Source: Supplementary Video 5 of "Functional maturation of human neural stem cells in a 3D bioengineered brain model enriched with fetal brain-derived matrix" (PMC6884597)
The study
The authors grow human induced neural stem cells, directly reprogrammed from neonatal foreskin fibroblasts, in ring-shaped porous silk scaffolds filled with collagen I gel. The gel is either left unsupplemented or mixed with decellularized extracellular matrix (ECM) from fetal or adult pig brain. They test how the matrix affects the differentiating cells over months in culture.

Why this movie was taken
It is one of six recordings of unstimulated cultures, covering three gel conditions at 3 and 7 months. This one is an adult ECM construct at 3 months. Cells were loaded with Fluo-4, a calcium dye that brightens when calcium rises, and filmed live at 37 °C by fluorescence microscopy. Single greyscale panel. Recorded at 20 frames per second (50 ms per frame), 500 frames, about 25 s of real time; played at 50 frames per second. No scale is given.

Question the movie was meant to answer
Is there spontaneous calcium activity in this culture, and if so, where and with what timing?

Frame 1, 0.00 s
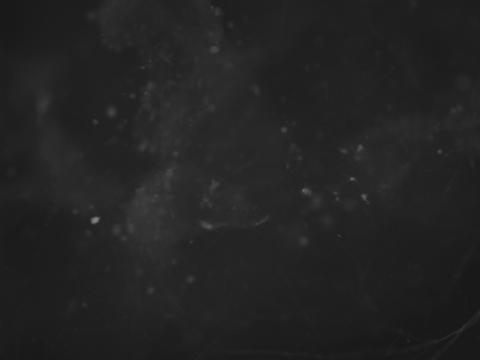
Human neural stem cells, reprogrammed from skin fibroblasts, have had three months to differentiate in collagen gel carrying adult brain matrix, and the film asks whether their progeny now signal without a stimulus. In other work such cells give rise to neurons and astrocytes. A firing neuron opens voltage-gated calcium channels, so its cytosolic calcium jumps quickly and is then pumped out over a second or more; astrocytes more often release calcium from the endoplasmic reticulum in slower waves. Fluo-4 reports both, and 50 ms sampling should help separate them by their kinetics, though not resolve every spike.

At this moment most cells show weak Fluo-4 signal, consistent with low resting calcium. Scattered rounded bodies, probably somata at several depths, lie around hazy masses that may be dense cell aggregates out of focus. One elongated cell appears to extend a long, thin process, suggesting neuronal or glial differentiation. The curved strands at the edge could be neurite bundles or silk fibres. One compact cell beside the central mass is far brighter than the rest: it may be mid-transient, heavily dye-loaded, or dying with calcium it can no longer clear. A single frame cannot decide; only a rise and fall would demonstrate activity.

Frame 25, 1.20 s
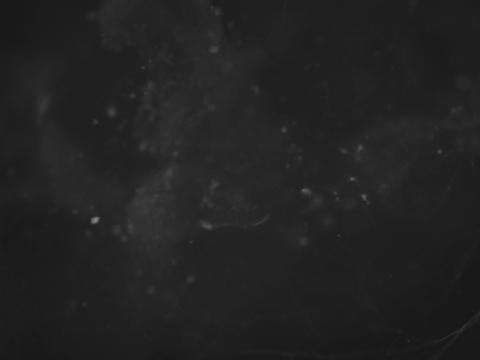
One cell is already signalling. A small, dim cell in the granular column that joins the central mass to the cap-like mass raises its Fluo-4 signal within about 50 ms and lets it fall over roughly 0.4 s, peaking near 0.4 s and again near 0.85 s. This sharp-rise, slower-fall shape suggests brief calcium entry or release followed by pumping, as in a repetitively active immature neuron, but the dye does not show the source. It can be called the early oscillator. The brighter somata and the elongated cell with its process show no such event.

The very bright compact cell shows no transient of its own. It dims by about 4%, together with cells and background, so this is not calcium clearance. Lack of a decay of its own makes a brief spike-driven transient unlikely; a slow glial elevation, sustained high calcium in a damaged cell, or heavy dye loading all remain possible. Its brightness alone should not be counted as activity.

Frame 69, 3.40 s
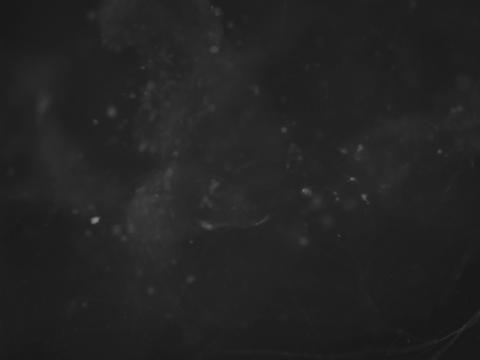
A second cell switches on. In the granular column, beside the early oscillator, a neighbour that had been flat jumps within about 0.1 s at 2.1 s and then repeats at 2.8 and 3.3 s without falling fully back to its starting level. An abrupt start followed by repeated transients fits a cell crossing a threshold for firing or for cyclic calcium release; this movie cannot tell which. The early oscillator peaks at about 1.35, 2.3 and 3.15 s, so the two are close in rate but not clearly locked in phase. A cell in the far haze band also brightens, more slowly, from about 1.8 to 3.4 s. Separated cells are therefore active with different time courses, and there is no field-wide burst.

The elongated cell stays brighter at its soma and at the far end of its process than along the middle, and this pattern does not travel. That argues against a calcium wave moving along the process; thickness, dye content or a process dipping out of focus would explain it better.

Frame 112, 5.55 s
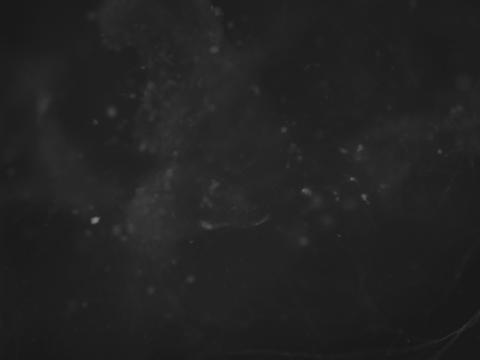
Activity spreads to more cells without becoming a network burst. The two oscillating neighbours in the granular column continue, the early one peaking near 3.7, 4.4 and 5.15 s and the later one near 4.2, 4.9 and 5.4 s. A dim, rounded body at the far edge of the culture, beyond the curved hazy band, starts pulsing at about 4.0 s. It is too distant from the pair for direct contact to be visible, so it may be paced independently.

Two other cells are changing on a slower scale. One lies beside the oscillating pair and is brightening over seconds; the other, in haze among the small bright cells on the far side, has been climbing since about 2 s. Slow rises like these fit prolonged release from internal stores or sustained entry, and are often glial. In striatal slices, however, both putative neurons and astrocytes produce slow, store-dependent events (PMC3893197), so speed alone does not identify them. The far haze cell that peaked at 3.4 s is now returning toward rest.

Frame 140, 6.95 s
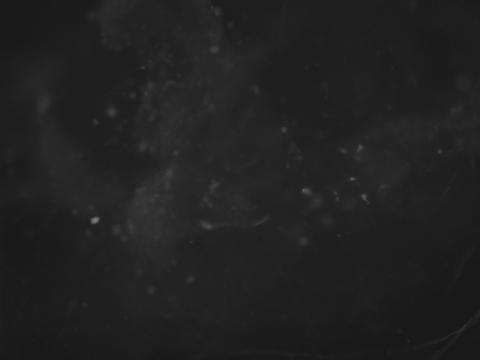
The active cells keep their separate patterns over these 1.4 s. The early oscillator fires at about 5.95 and 6.7 s, its neighbour repeats at a similar rate but with shallower troughs, and the pulsing body at the far edge peaks near 6.25 and 6.95 s, about every 0.7 s. Shallower troughs suggest that calcium in the late starter is not fully cleared between events.

The slow cell beside this pair is still brightening, while the slow riser on the far side is beginning to level off. These rises are local: they stand out against the hazy mass and background, which are dimming together over the same seconds, so illumination cannot cause them. No wave visibly joins the slow cells, which lie far apart. A prolonged glial-type elevation, or a store-driven rise in an immature neuron or progenitor, would both fit. The very bright compact cell dims only with the field and shows no event of its own.

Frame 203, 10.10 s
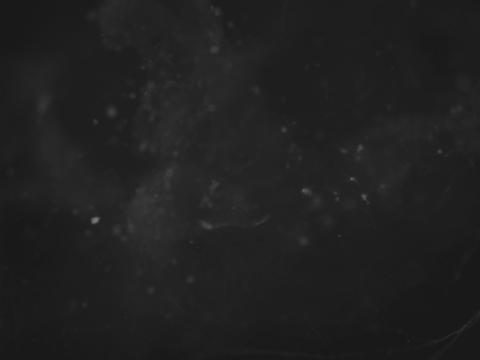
A previously quiet cell produces an isolated, fast transient. On the side of the granular column facing the elongated cell, its Fluo-4 signal jumps by about a fifth within 0.15 s near 7.9 s, halves in about 0.3 s and is back at rest by 0.9 s. This is the clearest single event so far and has the shape expected of brief firing, with rapid calcium entry followed by pumping. No shared jump accompanies it, so it is not a visible network burst.

The early oscillator fires at 7.6 s, pauses for 1.8 s, and fires again at 9.4 s, so its drive or its calcium supply is probably failing. Its neighbour stays high with smaller ripples. The slow cell beside them peaks near 8 s and starts to fall. The far haze cell rises a second time, smaller and briefer, near 9.3 s, and the slow riser on the far side nears its plateau. Several cells are thus active, each with its own timing.

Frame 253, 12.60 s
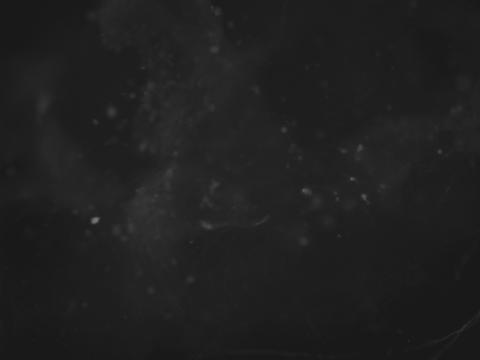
The early oscillator is shutting down. It fires at about 10.4 and 11.45 s, at longer intervals than before, and after the last transient its Fluo-4 signal decays to a low, steady level by about 12.5 s. Slowing before silence fits weakening excitation, inactivated channels or a store that refills more slowly; the movie cannot choose among them. Its neighbour does not stop with it and still ripples at raised calcium, so the pair is not tightly coupled.

A dim cell on the outer side of the same granular column shows a modest elevation from about 10 to 12 s. The slow cell is falling back, and the far-side riser begins a slow decline. Another dim cell, between the column and the bright lobe of the central mass, pulses near 10.35, 11.25 and 12.55 s. The very bright compact body shows no transient. It could be a damaged or heavily loaded cell, or autofluorescent material, since steady light alone does not prove Fluo-4.

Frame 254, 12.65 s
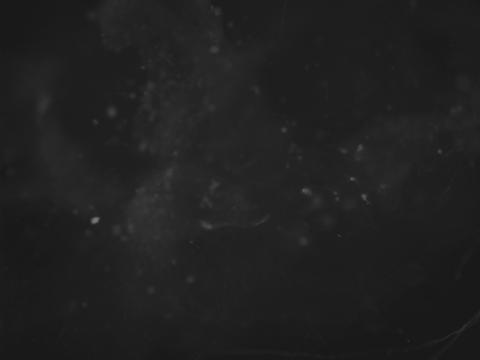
This single 50 ms step contains no calcium event that can be assigned to one cell. Cells, hazy masses and empty background all brighten together by a percent or two, and biology would hardly raise calcium in every cell and in cell-free gel at once, so the change is better read as illumination or encoding.

The state of the active cells nevertheless matters here. The early oscillator is at its low, quiet level. The late starter remains well above its level of the first two seconds, with ripples continuing, so this cell probably still fails to clear calcium fully between events. The slow cell beside them is part-way through its decline. A slow glial-type change could not be recognised within 50 ms, so the step says nothing for or against one.

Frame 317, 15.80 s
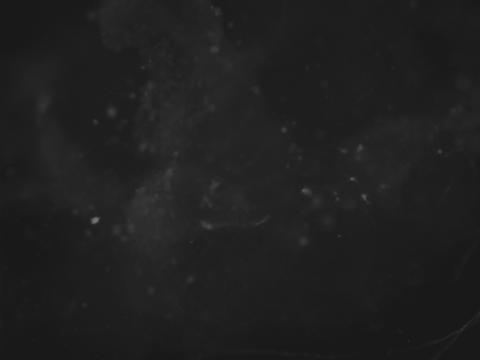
Activity continues in fewer, weaker cells. The dim cell between the granular column and the bright lobe pulses near 13.65 and 14.9 s, slower than the roughly 0.7 s rhythm of the fast cells earlier on. The late starter stays at raised calcium with shrinking ripples; either its calcium is now near a plateau, or its events come too fast for the dye to fall between them. The early oscillator remains silent, and the slow cell is almost back at rest after an elevation lasting about 15 s. A dim cell at the cap end of the column probably switches on near 13.6 s and repeats about once a second, though its signal is small.

The cells hold their positions, so drift through focus is unlikely to create these events. Cells, haze and background have together lost roughly a tenth of their brightness since the start, with a partial recovery on the way. Bleaching may contribute, but fluctuating illumination must too, so that shared fall says nothing about calcium.

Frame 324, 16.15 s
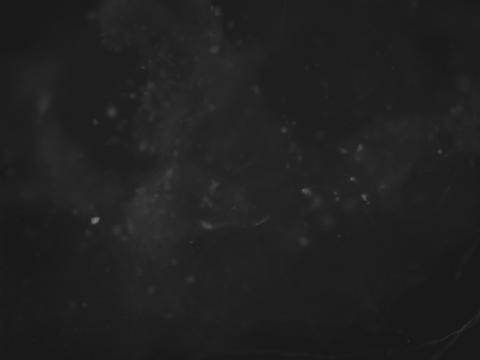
The dim cell between the granular column and the bright lobe produces another pulse, peaking near 16.05 s, a little over a second after its last. Its rhythm has become slow and fairly regular. No other cell shows a new onset in these 0.35 s: the early oscillator stays silent, and its neighbour remains at raised calcium with small ripples.

Fine detail that had softened at 15.80 s is partly back, in unrelated cells and in the edge strands together, with a slight gain in brightness across the field. Calcium would hardly rise everywhere at once and equally in strands that may be silk, so this is better read as image compression or illumination. The very bright compact cell changes only along with the rest, which is not a transient. The interval is too short to test for slow glial release.

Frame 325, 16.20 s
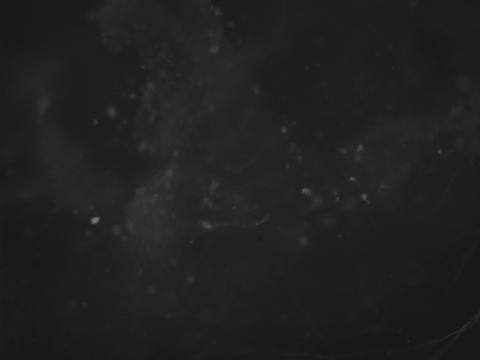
No calcium event can be assigned to a cell in this 50 ms step. The central mass, the very bright compact cell, the strands at the edge and the background brighten together by a percent or two. A synchronous burst would raise the haze of packed cells, but it would not raise the strands and cell-free gel as well, so a shared imaging change is the better reading.

The step shows how a hazy culture should be judged. Overall brightness here is dominated by light that moves with the whole field, while the real signals seen so far are local: a small body rises against its immediate surroundings and then falls. By that standard the late starter still holds raised calcium, the early oscillator is at rest, and the dim cell near the bright lobe is between pulses. A few cells firing deep inside the mass could still go unseen.

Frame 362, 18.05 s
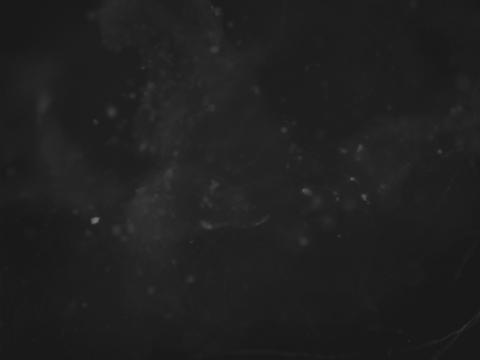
The culture is quieter than in its first 12 s but not silent. The dim cell between the granular column and the bright lobe pulses again near 17.05 s, keeping its interval of a little over a second. The small-signal cell at the cap end of the column also continues, at about one event per second. The late starter keeps its raised Fluo-4 level with ripples only slightly above noise, so calcium entry or release in it probably still outpaces full clearance. The early oscillator and the slow cell stay at rest, and the cell that fired once near 7.9 s has not repeated.

The elongated cell and the very bright compact body show no event of their own. After 18 s the compact body remains ambiguous: an injured cell, a heavily loaded cell, an autofluorescent dead cell or a silk fragment could look the same. The brightest bodies have so far told less about activity than the dim ones.

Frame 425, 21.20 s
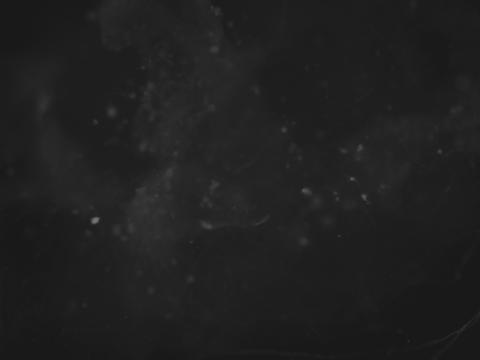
The dim cell between the granular column and the bright lobe keeps pulsing, with clear peaks near 18.25, 19.45 and 20.3 s. Its persistence shows a pacemaker-like repetition within one cell, whether driven by membrane voltage, synaptic input or store cycling. The early oscillator shows one low hump just after 18.1 s, less than half the size of its former transients, so any recovery is marginal. Its neighbour still sits above its starting level, with ripples sinking toward the noise.

The activity seen over 21 s is unevenly shared. Most visible bodies, including the brightest somata and the elongated cell, have shown no clear event, while about nine mostly dim cells have produced repeated pulses, isolated transients or slow elevations. An average firing rate across all cells would therefore mislead. The active cells follow different rhythms, and no synchronous burst has been visible.

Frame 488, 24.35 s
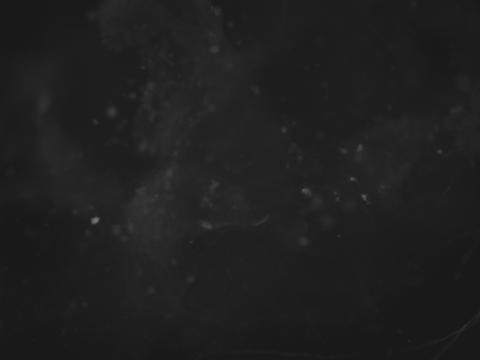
The cell that fired once near 7.9 s fires again at 22.0 s. Its second transient, 14 s after the first, jumps by about the same amount within 0.1 s and again decays to rest in roughly a second. Two matching events at the same small body are strong evidence for a living, dye-loaded cell with a repeatable calcium response, and the speed favours brief neuronal-type firing, though no marker confirms it. No shared jump appears in the other visible cells.

The dim cell near the bright lobe pulses at about 22.25 s and then stays low for the next two seconds, longer than its recent interval, so it has paused or stopped. The late starter remains above its original level. Blocking sodium channels would test whether spikes drive these events: in human stem-cell-derived cortical neurons, that abolished most spontaneous transients (PMC6937972). This movie alone cannot credit or blame the adult matrix.

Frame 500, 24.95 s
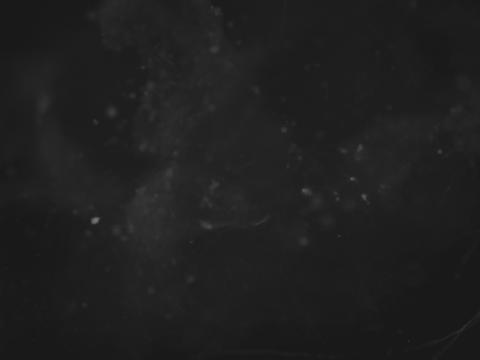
The recording ends in a quiet 0.6 s with no clear new transient. The late starter still holds its Fluo-4 signal above its starting level, the far-side riser has fallen only part of the way back, and the early oscillator, the slow cell and the cell that fired twice are at rest. The field is near its dimmest, with a small shared step up, which is not calcium. A faint lone body beyond the cap-like mass may be brightening, but too late to show whether it would fall.

Over the full 25 s, then, this field does show spontaneous calcium activity, sparse and mostly in dim cells of the granular column, with timing from about 0.7 s rhythms to elevations of many seconds. The cells could be neurons, glia or progenitors. Blocking voltage-gated sodium channels, then depleting calcium stores, would separate spike-driven from store-driven events; staining the same field would identify the cells.

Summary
Human neural stem cells reprogrammed from skin fibroblasts have had three months to differentiate in collagen gel with adult brain matrix, and some of their progeny signal without a stimulus. At 0.00 s the field looks static: rounded bodies, hazy masses that are probably dense aggregates, and one elongated cell with a long process. Most bodies show no clear event, but about nine mostly dim cells raise and lower their Fluo-4 signal against their surroundings.

Several lie in the granular column joining the central mass to a cap-like mass. One oscillates from the start, every 0.5 to 1 s, then slows and stops by about 12.5 s. Its neighbour switches on at 2.1 s, oscillates, and stays at raised calcium to the end with shrinking ripples. A third beside them rises over 8 s and is back at rest by about 16 s. Another fires two matching fast transients, near 7.9 and 22.0 s. A dim cell near the bright lobe pulses, its interval lengthening to about 1.2 s, until 22.25 s. On the far side, one cell rises and falls slowly and another has two elevations; a body at the edge starts pulsing at 4.0 s. The whole field also loses about a tenth of its brightness, unevenly; cells and background share this, so it is not calcium.

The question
Yes, there is spontaneous calcium activity. It is sparse and concentrated in the granular column, with a few active cells elsewhere. Fast events rise within about 0.05 to 0.15 s and decay within about a second, with repeat intervals of roughly 0.5 to 1.2 s in the oscillating cells and 14 s in the cell that fired twice. Slow events last from a few seconds to more than 15 s. No synchronous burst or travelling wave was seen.

The count is a minimum, since haze and video compression could hide small or deep events. In the companion recordings, the fetal-matrix field at 3 months shows many clearer transients and the unsupplemented field shows none as fast or as large. With one field per condition here, that comparison cannot show what the matrix does.

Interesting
1. Fast and slow calcium events occur side by side in the granular column. The fast ones suggest firing neurons and the slow ones glia or store release, but slow, store-dependent events occur in putative neurons as well as astrocytes (PMC3893197), and differentiating human midbrain stem cells use both external calcium and internal stores (PMC5671755). The timing is clear; the cell types are not. Blocking sodium channels, depleting stores, and then staining the same field for MAP2 and GFAP would test this.

2. One oscillating cell stops while its neighbour, which started later, stays at raised calcium. The pair may share input, but their timing was not clearly locked. The switch-on and switch-off are clear; coupling is a guess. Longer recording, with gap junctions and then synaptic receptors blocked, would test it.

3. The brightest body shows no calcium event, while dim cells do. It dims by about an eighth, along with the field, and could be an injured cell, a heavily loaded cell, or autofluorescent debris. Imaging before dye loading, a dead-cell dye, and ionophore followed by calcium chelation would separate these.

